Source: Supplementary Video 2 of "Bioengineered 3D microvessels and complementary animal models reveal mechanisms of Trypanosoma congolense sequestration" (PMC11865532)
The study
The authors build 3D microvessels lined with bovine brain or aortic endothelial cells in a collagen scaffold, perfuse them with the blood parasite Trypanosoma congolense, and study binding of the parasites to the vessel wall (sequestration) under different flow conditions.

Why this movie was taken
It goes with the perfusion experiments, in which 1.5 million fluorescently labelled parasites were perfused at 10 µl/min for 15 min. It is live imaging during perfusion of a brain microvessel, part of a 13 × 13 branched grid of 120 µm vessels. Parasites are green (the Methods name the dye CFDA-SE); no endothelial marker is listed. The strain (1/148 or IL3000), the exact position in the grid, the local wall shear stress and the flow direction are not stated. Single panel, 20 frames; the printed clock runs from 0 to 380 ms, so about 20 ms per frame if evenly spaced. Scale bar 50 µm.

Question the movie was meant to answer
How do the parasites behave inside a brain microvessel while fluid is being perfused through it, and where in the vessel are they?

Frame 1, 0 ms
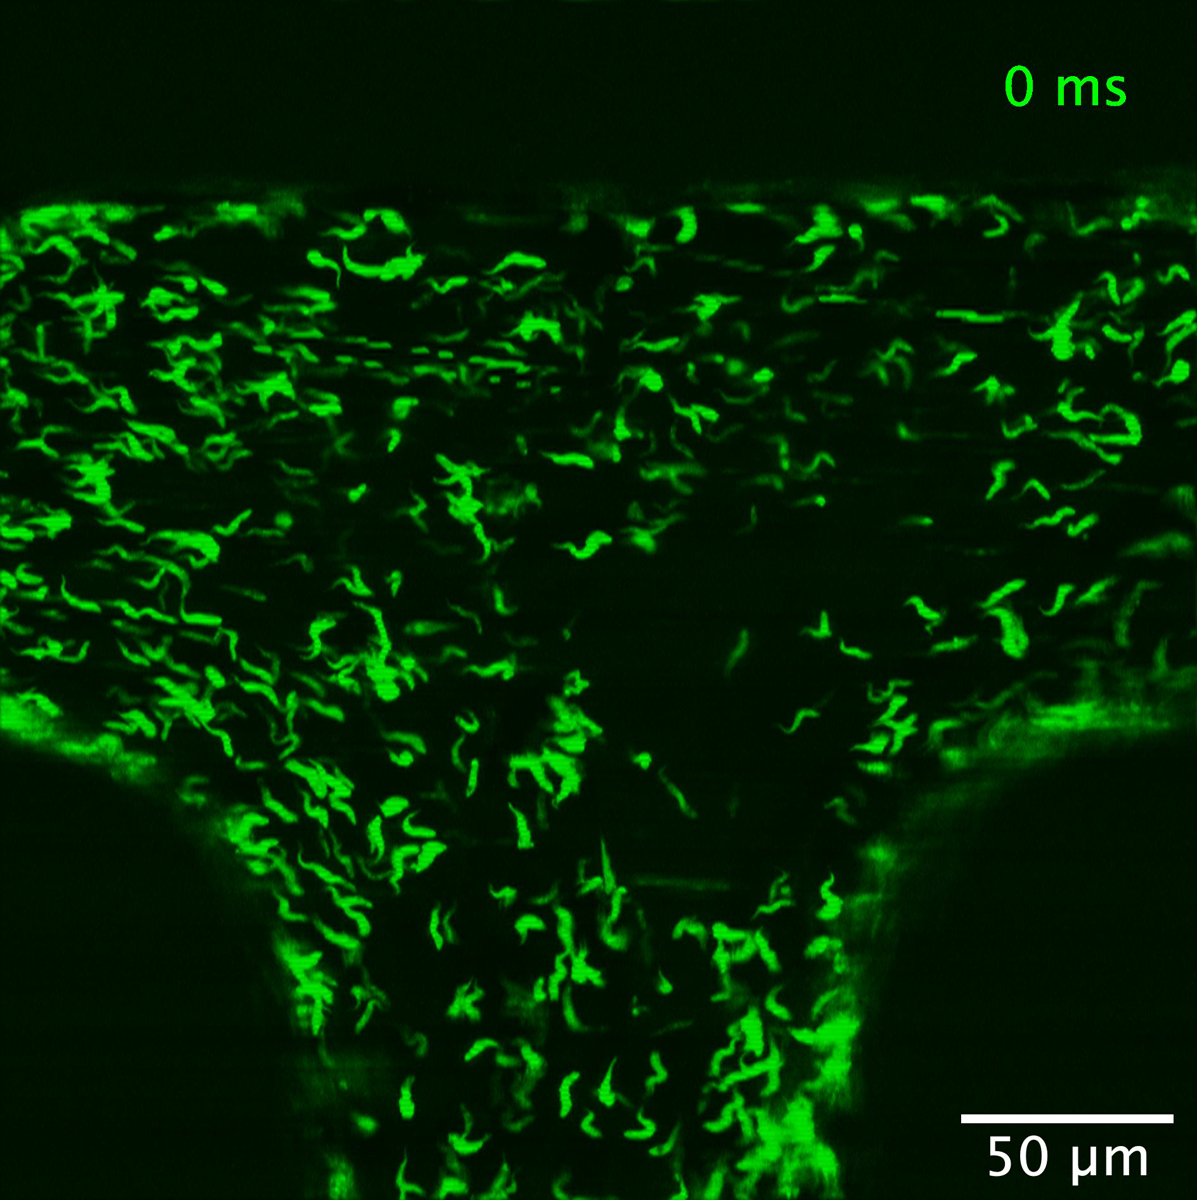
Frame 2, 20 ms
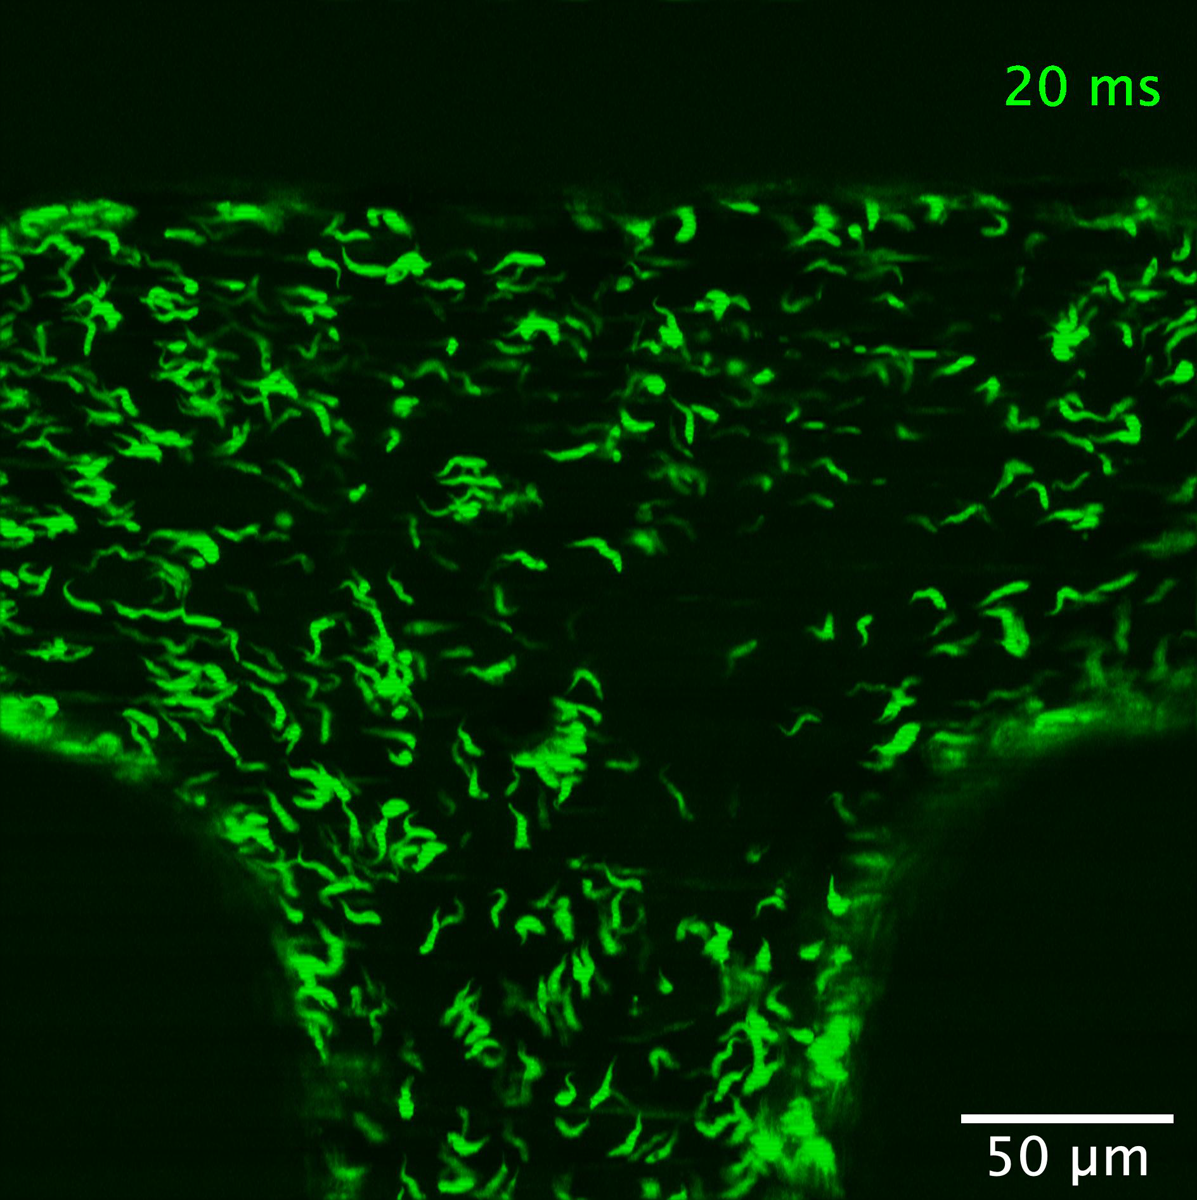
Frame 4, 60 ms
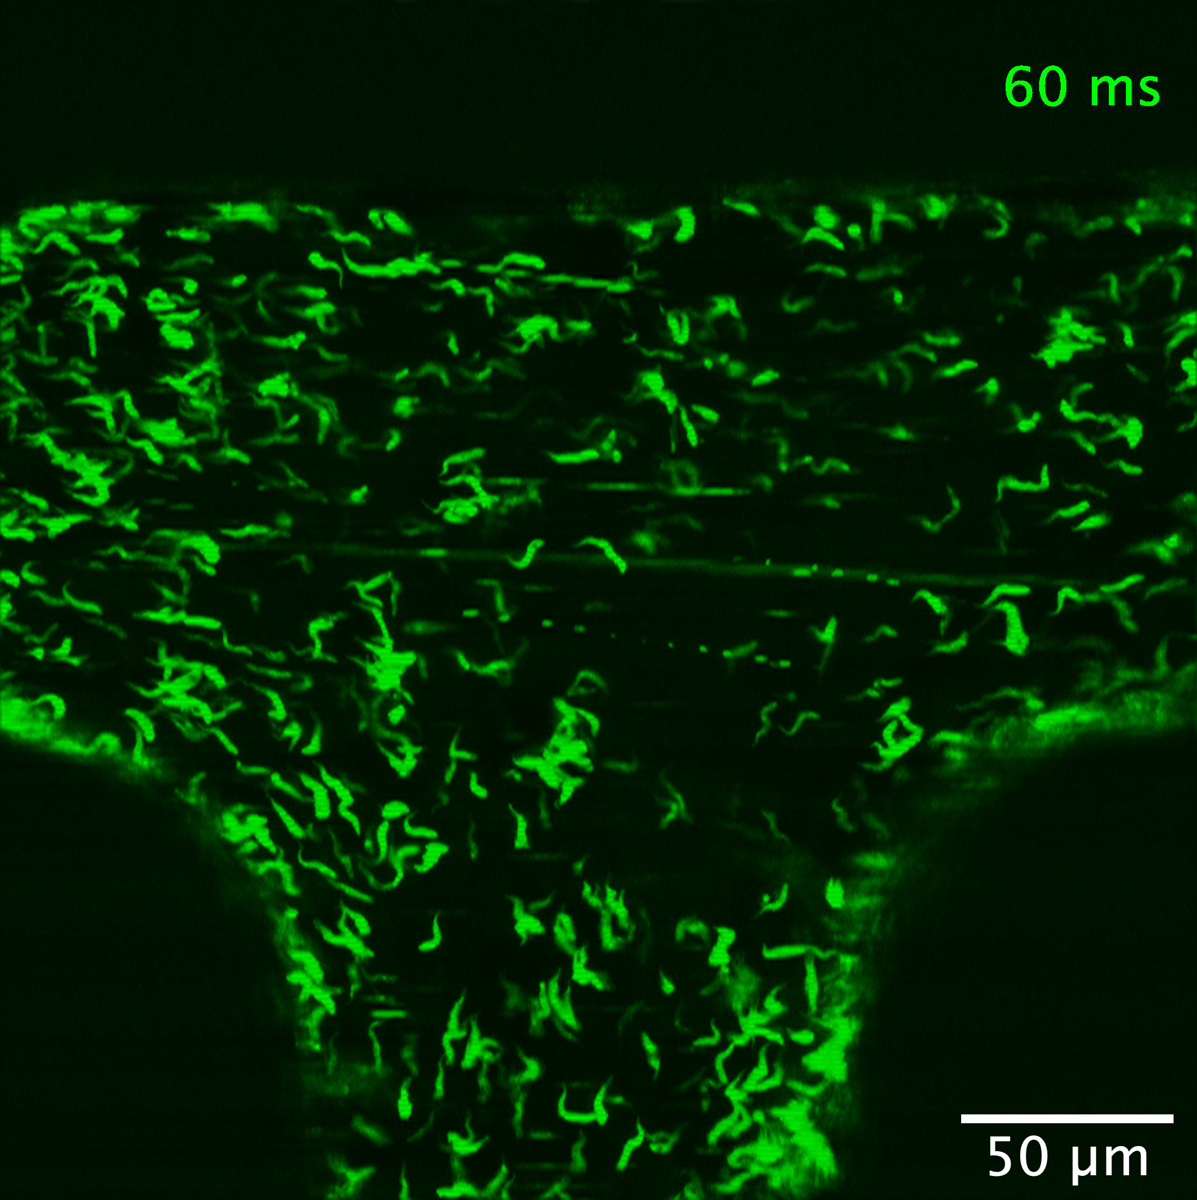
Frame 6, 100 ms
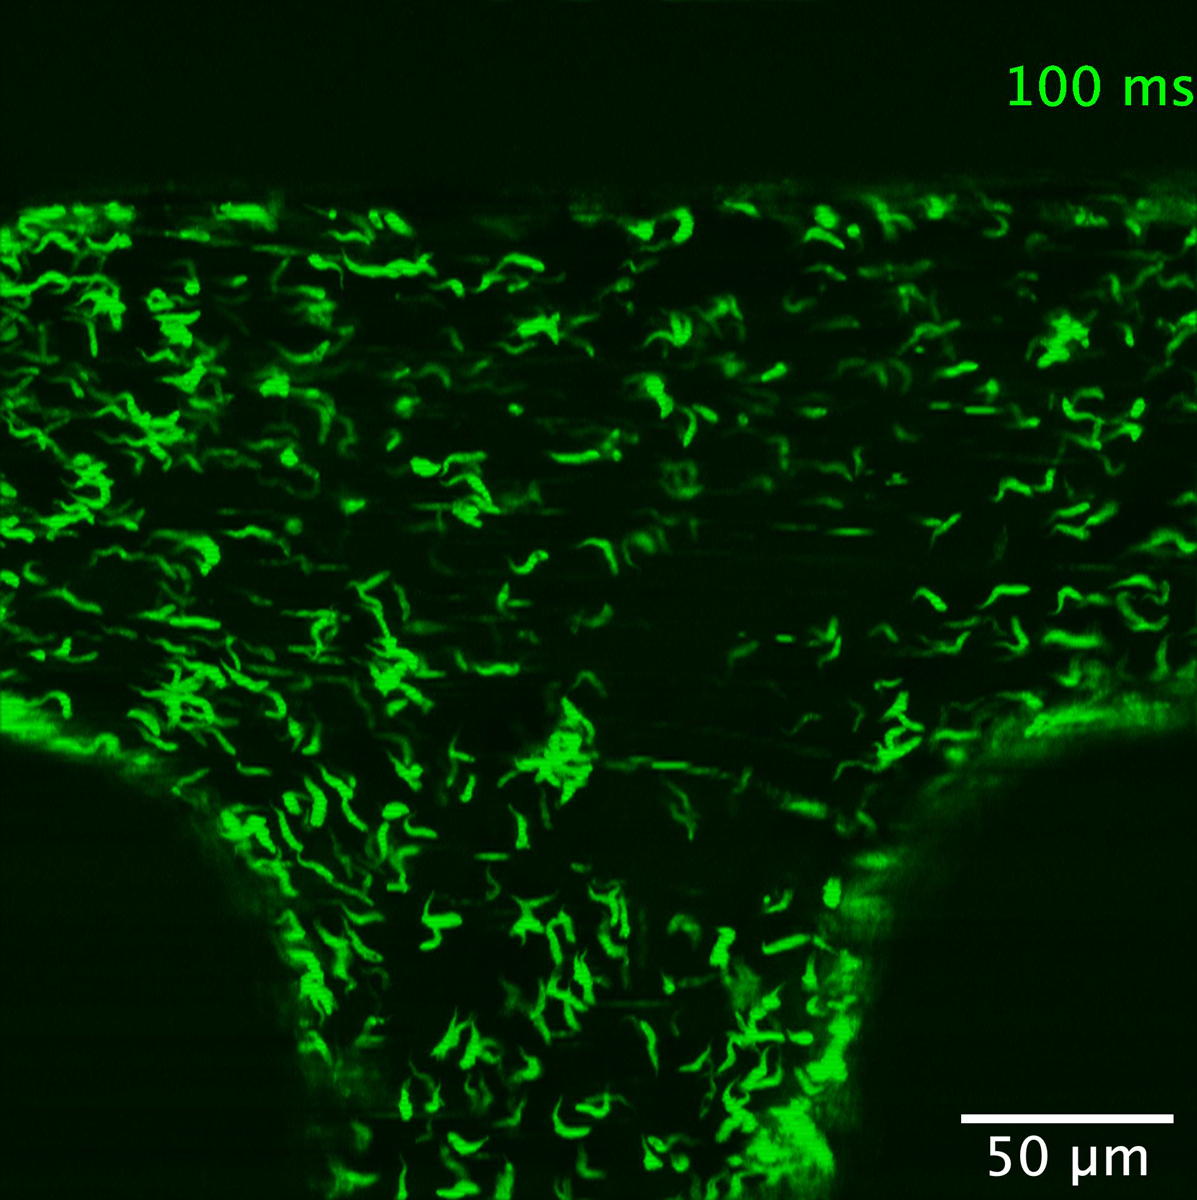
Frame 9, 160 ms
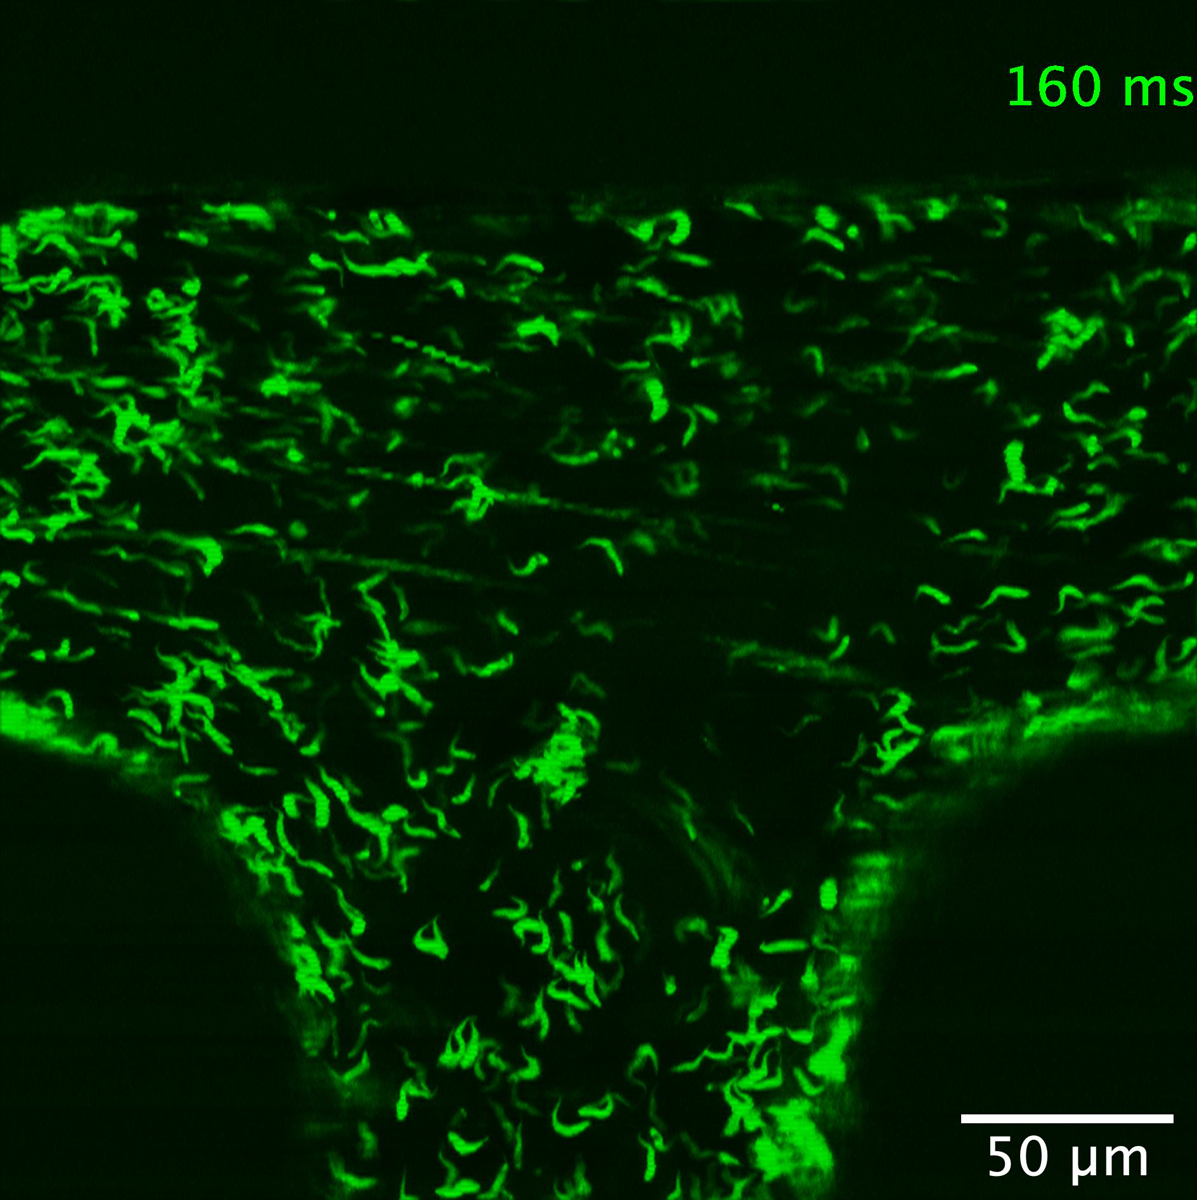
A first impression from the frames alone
Held parasites trail downstream from their tapered end like weathervanes, except in the crowded arm. Seen: many held bodies lie along the local vessel axis with the thick end away from the probable inflow, and the alignment turns with the vessel into the branch. The counts in the summary show this bias in three regions and none in the crowded arm. Known: the tapered end of a trypanosome is normally the flagellar, anterior end, and T. congolense attaches by its flagellum. Inference: drag swings bodies around a flagellar tether, so single cells report local flow direction. Loss of the bias in the crowded arm could reflect mutual shielding, contacts between cells, weaker wall flow or attachment at more than one site.

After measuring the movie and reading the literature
Wall-held trypanosomes lie thin end upstream
In one short film of one artificial brain vessel, 81 of 99 measurable wall-held parasites pointed their thin end upstream and their thick end downstream, and this direction turned with the vessel into a side branch; that flow swings them around a flagellar attachment is likely but untested.

The decisive tests for a flagellar weathervane, an end marker and flow stopped or reversed, cannot be run on this 0.38 s movie. One test that could be run gave mixed results. What follows is a confirmed orientation pattern with a likely but untested cause.

Trypanosoma congolense sticks to vessel walls, often by its flagellum. The first reader proposed that held parasites trail downstream from their tapered end, except in the crowded arm. I registered the frames, tracked separable bodies, merged repeats, and compared the width of the two ends. The thick end lay downstream in 81 of 99 bodies, and in 81/103 and 79/102 at two other thresholds. About one in five pointed the other way. The preferred direction is rightward in the arms, diagonal on the shoulder and downward in the branch, which a fixed display artefact would not produce.

Flow direction is not stated by the authors. Fast-cell staircases run right and down 44:3 in the centre, assuming a top-to-bottom scan, but only 3:2 in the branch. Frame-to-frame skew of moving signal needs no scan order and survives registration: rightward in both arms, downward on the shoulder and in the branch. Creep of held cells, which I first counted as support, does not survive registration in the right arm (7 right, 10 left) and I no longer rely on it.

The exception fails. The crowded left arm gave 11/12, 8/10 and 8/14, not different from the rest, and alignment did not follow local density. Few cells are separable there, so a milder loss stays possible.

If cells are tethered by the thin end, that end should be steadier. It was in frames 1-10 (60/98, 64/97, 65/101), but not in frames 11-20 (48/98, 54/97, 50/101), and over all frames only one threshold reached p 0.03. I split the movie after an inconclusive full-length test, so the early result is exploratory. Examples do show a fixed thin tip, and the source SEM shows one flagellar-tip contact. Drag on cells held by the thin end remains the best explanation, about 70%. Upstream swimming is not excluded, and tilt may mimic taper.

All five main figures were opened; none plots orientation, and key-word searches of text and MOESM1 found no mention. The nearest paper, PMC9307270, reports distal-flagellum attachment under flow in mouse brain. What is left as new is the polarity count and its turn at a junction, in one vessel with no replicate: a modest new case of a known kind.

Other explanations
1. Active upstream swimming or rheotaxis, flagellum leading (about 15%). For: parasites moving against flow reported in mouse vessels (PMC9307270 Video 5). Against: several bodies hold one shape and place in the second half. The held-cell creep I first used against this rival does not survive registration in the right arm, so it is not excluded.
2. Optical taper from tilt out of the focal plane (about 10% as main cause). For: single plane, and the intensity asymmetry gives a similar picture. Against: tilt does not choose the upstream end unless flow sets it; then polarity is still flow-set but the thin end may be mislabelled.
3. Scan, blur or fixed-axis artefact (under 3%). Against: polarity turns about 90 degrees into the branch.
4. True flow is reversed, so the thick end is upstream, as in posterior anchoring (under 5%). Against: scan-independent skew points right in both arms and down in branch and shoulder. Weakness: it reflects slow or moving cells, no tracer was used, and branch streaks are too few (3:2).
5. Shielding in the crowded arm: no secure effect to explain.

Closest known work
Nearest: PMC9307270 (opened by key word): T. congolense in mouse brain vessels under unblocked flow often attached by the distal flagellum, other attachment sites scored, some cells moving against flow. Left as new: a population count of polarity relative to flow and its turn at a junction; I found none in the passages read.
PMC11865532 (opened, source): same movie; flagellar-tip contact in one SEM cell.
PMC6759355 (opened by key word): T. carassii anchors by its posterior end against strong flow in zebrafish vein, and elongated cells in small vessels point the flagellum against flow. One-end anchoring too, but opposite end and another species.
PMC10919850 (opened by key word): discusses T. congolense attachment by the flagellum against T. carassii; no flow orientation seen.
PMC10032539 (opened by key word): T. cruzi epimastigotes attached under flow by nanotubules, including from the flagellum tip; different stage and surface.
PMC4752354 (opened by key word): T. congolense has no free flagellum.
PMC6581867 (abstract only): Caulobacter surface attachment under flow.

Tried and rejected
Crowded-arm exception: left arm not different from the rest (Fisher p 0.45, 1.00, 0.08) and no density correlation. Held-cell creep as proof of flow direction: downstream in raw data, but not in the right arm after registration; withdrawn as independent proof. Region shifts by phase correlation had inconsistent wall references. Thin-end pivot by end-position spread: no consistent difference. Pivot by patch correlation: positive early, null late. Streak slope alone: assumes scan order and is sparse in the branch. Streak speeds not used: a rough hand estimate exceeded the paper's 15.2 mm/s maximum, so the clock or scan model may be off. Checks failed on script errors; rerun as 18 and 33.

